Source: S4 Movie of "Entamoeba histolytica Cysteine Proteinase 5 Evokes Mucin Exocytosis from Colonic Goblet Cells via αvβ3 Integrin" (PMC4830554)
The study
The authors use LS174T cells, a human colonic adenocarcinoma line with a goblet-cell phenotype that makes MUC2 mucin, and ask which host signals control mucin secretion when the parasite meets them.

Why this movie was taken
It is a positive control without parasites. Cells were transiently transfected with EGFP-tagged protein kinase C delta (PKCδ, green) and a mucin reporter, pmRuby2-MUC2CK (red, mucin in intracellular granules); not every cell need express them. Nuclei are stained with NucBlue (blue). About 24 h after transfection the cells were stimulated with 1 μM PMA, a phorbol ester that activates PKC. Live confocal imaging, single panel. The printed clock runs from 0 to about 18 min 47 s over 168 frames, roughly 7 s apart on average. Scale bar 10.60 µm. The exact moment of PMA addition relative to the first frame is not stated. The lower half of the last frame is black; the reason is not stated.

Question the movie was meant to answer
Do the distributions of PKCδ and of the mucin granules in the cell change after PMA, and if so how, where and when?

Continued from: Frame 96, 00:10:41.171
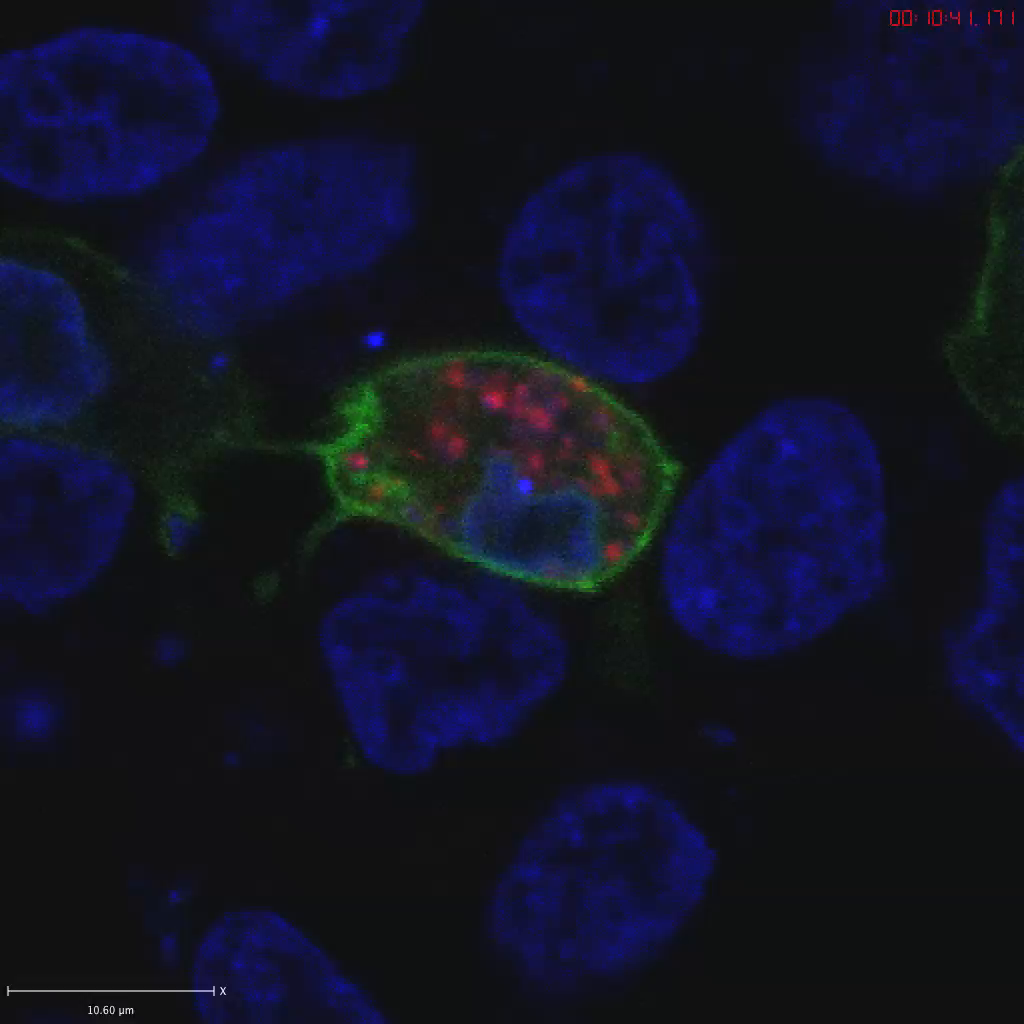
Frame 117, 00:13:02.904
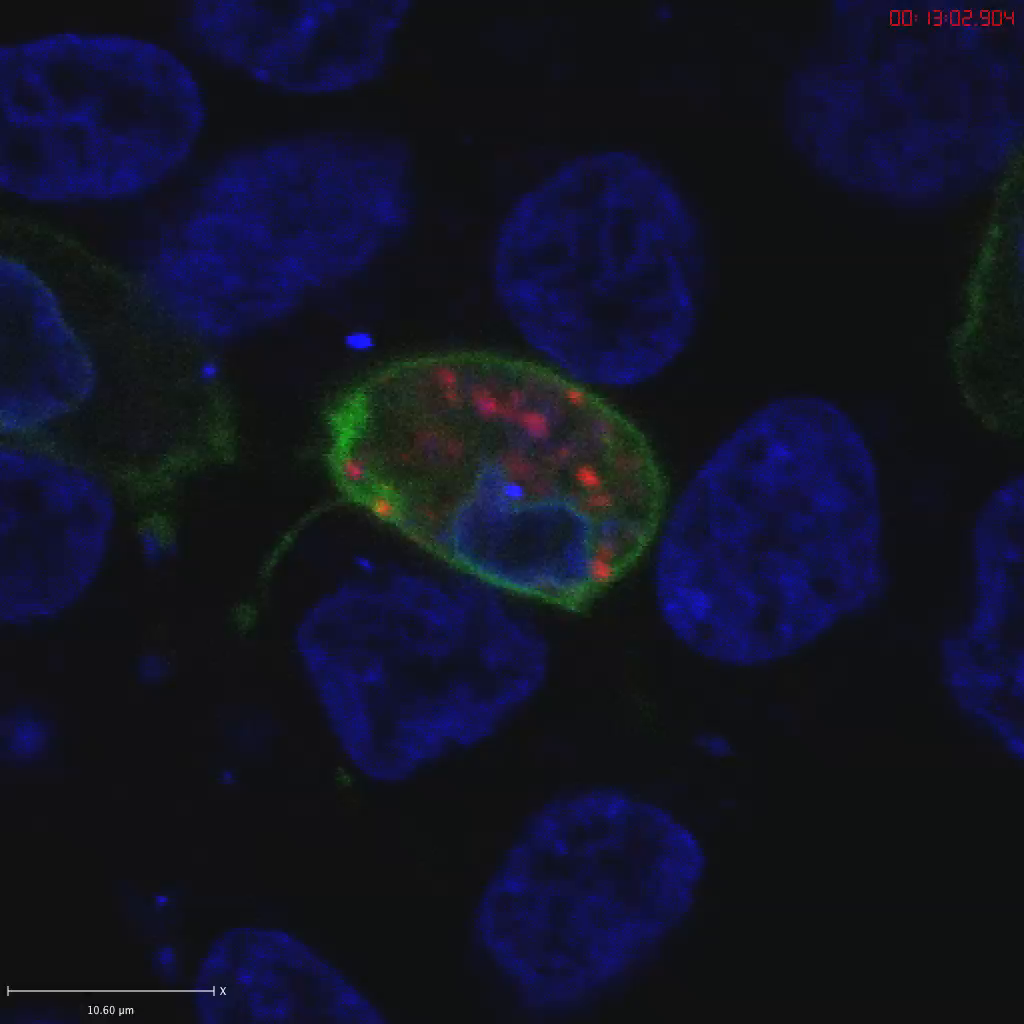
PKCδ now occupies two membranes, and the nuclear envelope stands out sharply. The envelope signal rises to almost three times that of the nuclear interior, where PKCδ falls below half the level of the surrounding cytosol; at the first frame's stage of the response the nucleus was filled with it. The plasma-membrane rim dims slightly while cytosolic PKCδ edges up, so some kinase may be leaving the nucleus or the surface for the cytosol. The neighbour's nuclear outline is equally clear.

The cell smooths its surface. The thickest PKCδ accumulation stays where the side lobe has flattened, probably folded or ruffled membrane left as the bleb was taken back. The sideways process toward the neighbour thins and disappears, while the lower one becomes a continuous curved thread ending in its bulb. That favours a tethered retraction fibre, though part of it may simply have come into the plane.

The MUC2 granules change unevenly. A cluster between the nucleus and the side lobe fades to a haze, while a granule brightens at the lobe's lower margin within about 45 s and persists. Others beside the nucleus and at the opposite lower margin also stand out. Outward transport before secretion is possible, but no continuous track, fusion or external mucin is visible.

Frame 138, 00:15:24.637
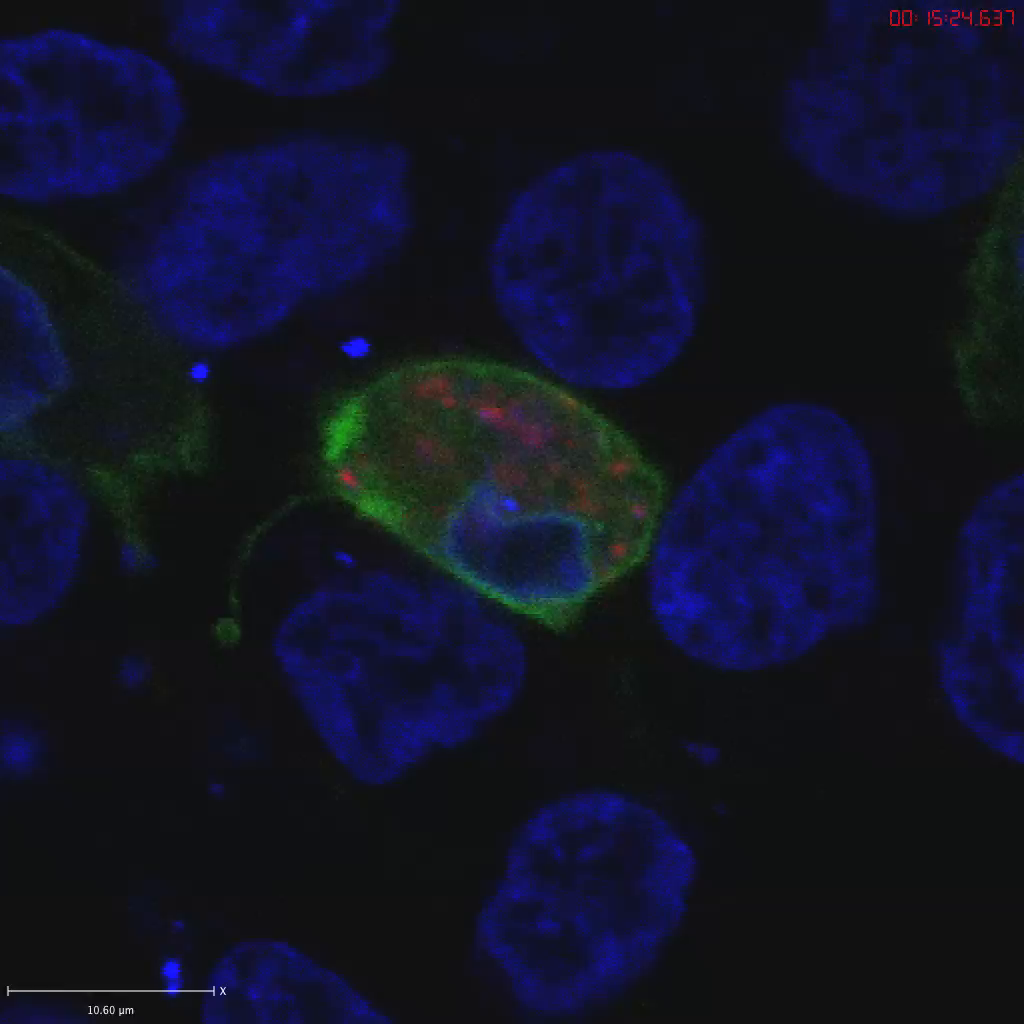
The MUC2 store loses more bright granules one at a time, mostly near the cell edge. In the flattened side lobe the lower of two marginal granules fades within about 45 s while its neighbour persists. A bright granule beside the nucleus then dims, and the one at the opposite lower margin holds out longer before weakening. The area occupied by strongly labelled granules falls about fivefold, yet total mucin signal drops only about 15%, so much of the label remains as dim spots and haze. Losses this staggered are not simple uniform bleaching and could reflect exocytosis or decondensation, but no fusion or external mucin is visible, and individual granules could leave the plane. The upper clusters dim but remain.

PKCδ is still on the plasma membrane and the nuclear envelope, and the nuclear interior stays depleted. Its cytosolic pool grows, so the surface rim stands out less although it is hardly dimmer. Kinase coming off the nucleus or other membranes is possible; this is redistribution, not further recruitment to the surface. A second PKCδ-rich patch becomes distinct where the lobe granule faded, perhaps ruffled membrane or, as a guess, membrane added by fusion. The distant PKCδ-expressing cell's rim turns diffuse, so slight local drift is likely there. The tethered thread persists with a rounder bulb, supporting a retraction fibre.

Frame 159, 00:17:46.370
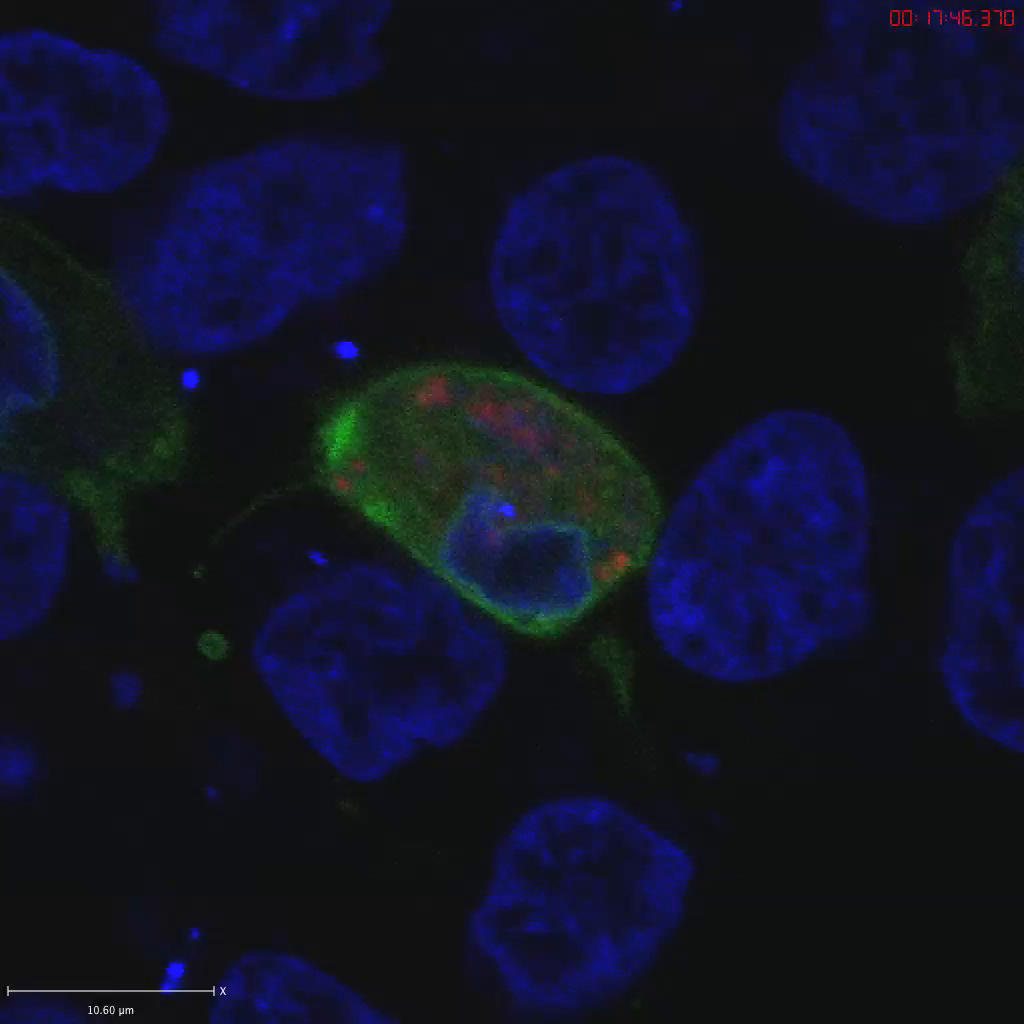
The cell appears to lose part of its tethered extension. The thread thins beside its bulb and parts from it near 15:50, and the gap then widens as the thread shortens; by about 17:25 a second, smaller PKCδ-positive dot has also separated from its end. The bulb stays nearby as a roughly 1.5 µm body with a brighter edge. It may have pinched off as a membrane vesicle carrying PKCδ, as retraction fibres can do in other cells, but a connection just out of plane would look the same. A tapered PKCδ-positive process also emerges beyond the opposite lower margin, where a faint patch was seen earlier, probably a lamella or fibre that is extending or drifting into focus.

PKCδ remains on the plasma membrane and nuclear envelope, and the nucleus stays dark, but the cytosol keeps refilling until it is nearly as bright as the rim. Membrane recruitment therefore persists while its contrast with the cytosol is largely lost.

The MUC2 store is now faint but not gone. The side-lobe granule gives way to two dimmer spots and small granules near the far margin fade, yet mucin signal strengthens again at the lower margin. That weakens my earlier suggestion of granule loss there and favours movement or focus. The bulb carries no visible mucin, and none appears outside the cell.

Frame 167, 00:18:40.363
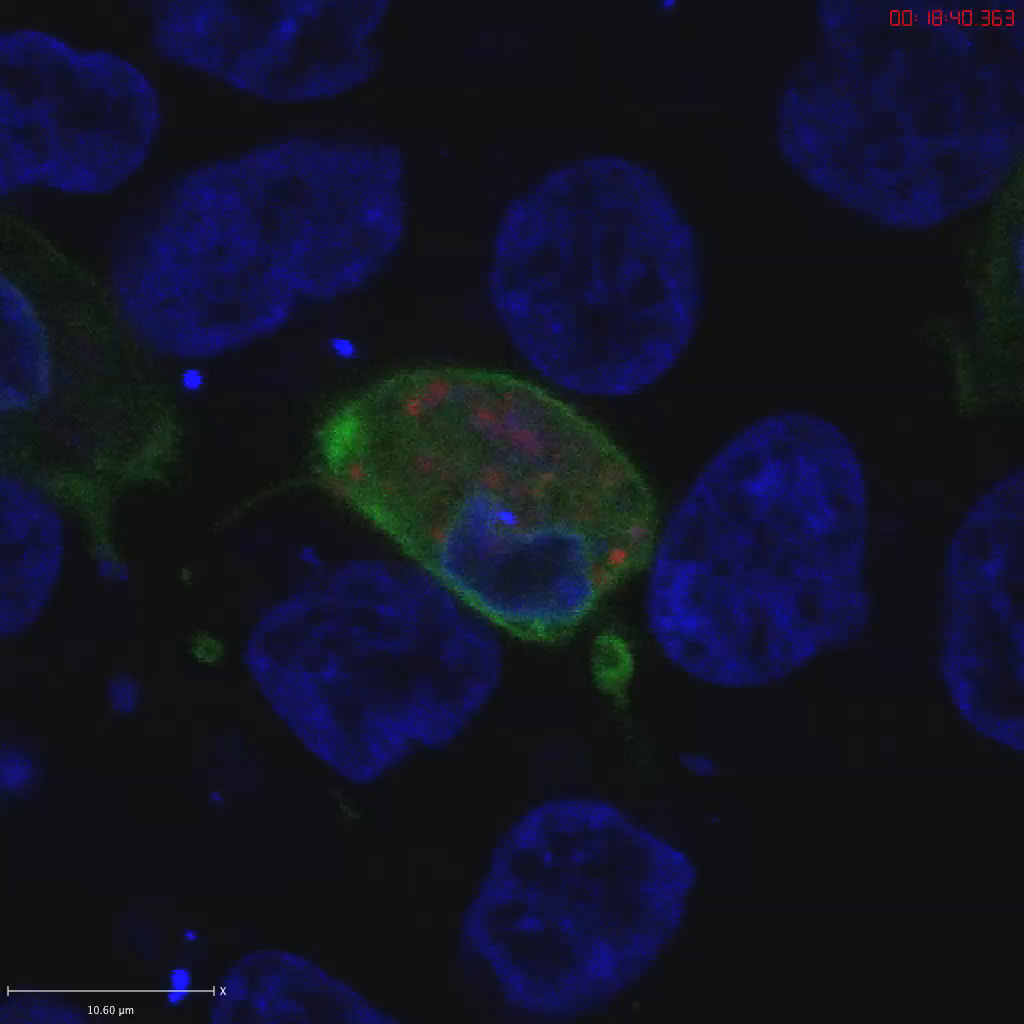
PKCδ-bearing membrane now folds into a ring just outside the cell's lower margin, where the tapered process had emerged. In under a minute the faint process gains a bright curved edge, which bends round into a nearly closed loop about 2 by 3 µm with a dim centre, its tail still attached. A curling ruffle or a small bleb seen in section would both fit. Phorbol esters drive ruffling and macropinocytosis in other cells, but uptake is not shown here, and a vesicle drifting into the plane is possible.

On the other side, the thread fades and shortens while its former end dot and the bulb stay apart from it, which modestly favours severing over a hidden connection.

PKCδ keeps its surface rim, side-lobe patch and nuclear outline, but the cytosol is now almost as bright as the rim, so only the nuclear interior remains clearly depleted. MUC2 granules shift modestly: the side-lobe pair is reduced to one clear spot and the lower-margin signal shrinks, while the upper clusters remain as dim patches. The ring carries no visible mucin, so PKCδ translocation is well supported, whereas secretion remains undemonstrated.

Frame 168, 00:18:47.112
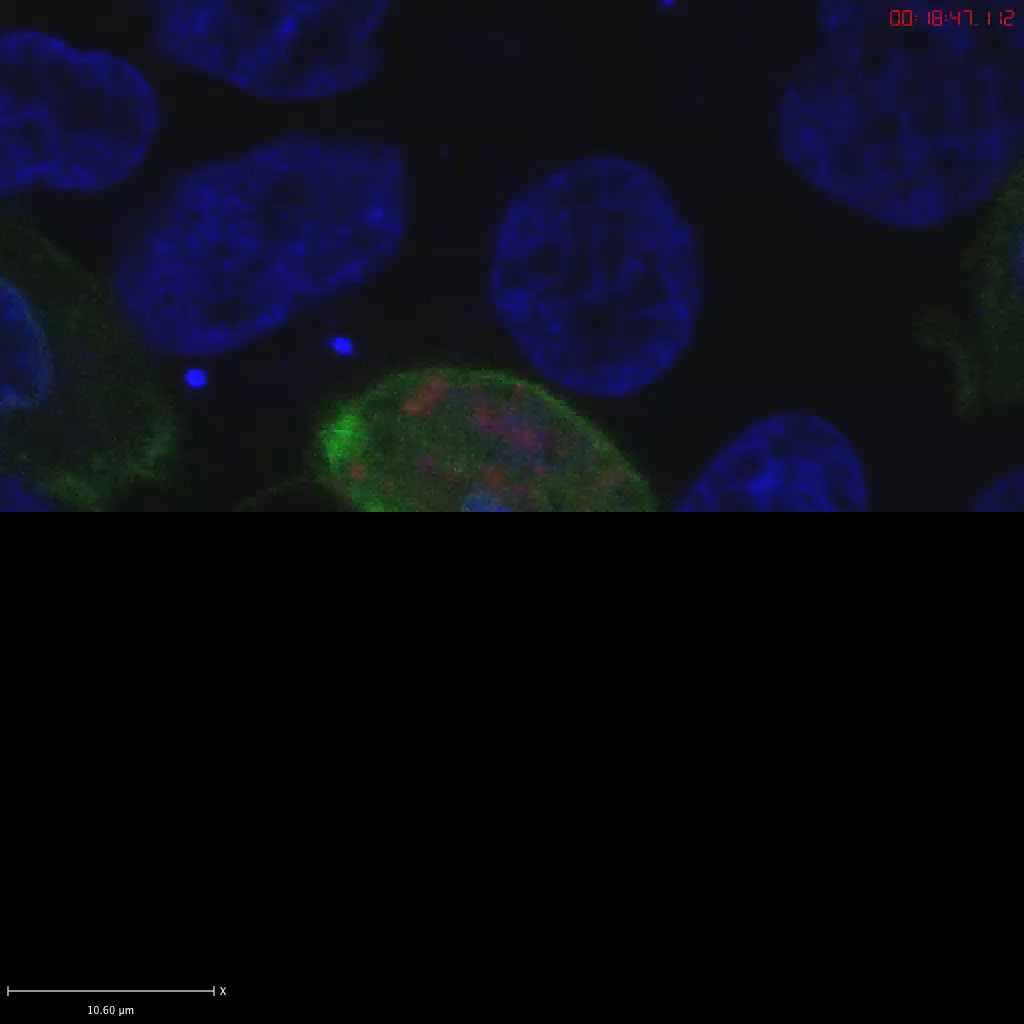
The visible half of the cell does not change detectably in these 7 s. PKCδ still lines the upper plasma membrane and fills the bright side-lobe patch, and the cytoplasm around them also holds much of the kinase. The dim upper MUC2 clusters and the side-lobe granule persist. Two neighbouring upper granules now look like one elongated patch, a change too small over one interval to separate from noise or slight movement.

The black lower half is missing image data, probably an interrupted scan, so the fate of the PKCδ ring, the bulb, most of the nuclear envelope and the lower-margin granule is unknown.

Overall, the PKCδ response is clear and comes in stages. A neighbour forms a rim by about 2.5 min and this cell between about 4 and 6 min; both then gather PKCδ at the nuclear envelope from about 7 min while the nuclear interior empties, as expected for C1 domains held by PMA on more than one membrane. The surface rim lasts, but the cytosol refills around it. The mucin response is less clear: granules dim strongly and unevenly after about 4.5 min, with no release seen. Slower or partial secretion is still possible.

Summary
In this goblet-like cell, MUC2 is stored in granules, and PKCδ can carry a diacylglycerol signal to the membrane. PMA mimics that signal and should hold PKCδ's C1 domains there. PKCδ responds in stages. A fainter neighbour forms a surface rim and empties its cytosol between about 1:40 and 2:35, while its nucleus keeps PKCδ. The granule-rich cell follows: its surface signal rises from below the cytosolic level near 4 min to about 1.8 times it at 6 min. From about 7 min both cells gather PKCδ at the nuclear envelope as the nuclear interior dims; in the granule-rich cell the envelope is nearly three times brighter than the interior by 13 min. Its surface rim lasts, but the cytosol later refills until the two are almost equal. A small bulge comes and goes at 4-5 min, a bleb about 4 µm wide inflates by 8:19, and the cell retracts it by about 10.5 min, so its cortex is probably still working. A thread ending in a bulb parts from it near 15:50. MUC2 signal jumps to a peak at 1:41 during a focus disturbance, holds steady until about 4.5 min, then falls by about 60% by the end, unevenly between regions. No granule fusion or mucin outside the cell is seen.

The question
The movie answers partly. For PKCδ the answer is clear: it moves from cytosol to plasma membrane by 2:35 in one cell and between about 4 and 6 min in another, then also to the nuclear envelope, as 2:35, 6:04 and 13:02 show. The delay after PMA is unknown because the addition time is not given; the stage and focus jump at 1:07 may mark it, but this is a guess. For mucin, labelled granules clearly weaken after about 4.5 min, close to PKCδ recruitment. Between 4:03 and 6:04 those on the spiky-flank side lose over half their signal while others hold, which uniform bleaching would not do, and unlabelled nuclei stay nearly steady. Partial secretion fits, and PMA is a known mucin secretagogue, but in related live imaging of these cells the authors could not separate falling MUC2 fluorescence from bleaching (PMC5626970). Bleaching, decondensation and movement out of plane remain possible here. Only one clear double-expressing cell is seen, without an untreated control in this movie, and half the final frame is missing.

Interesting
First, PKCδ reaches the nuclear envelope minutes after the plasma membrane and leaves the nucleoplasm, in two cells (10:41, 13:02). I am confident of the relocation. PMA may simply reach internal membranes more slowly, and related C1 ligands are known to send PKCδ to different membranes (PMC3749120), so this second pool could have its own substrates. A nuclear envelope marker, FRAP and a C1-domain mutant would test it.

Second, the two cells differ in timing by about two minutes, and the later one expresses more PKCδ. Expression level could set the visible delay, or the cells may differ in exposure to PMA. Comparing many cells with known expression and addition time would decide.

Third, the cytosol of the granule-rich cell refills after 8 min while its rim hardly dims, and a thick PKCδ patch stays where the bleb was retracted. Export from the nucleus, partial release or a shape change with depth could explain the first; folded membrane or a signalling domain the second. Z-stacks, a neutral membrane marker and F-actin, with vehicle and inactive phorbol controls, would help, and would also show whether the bleb and the apparently severed thread depend on PKC.

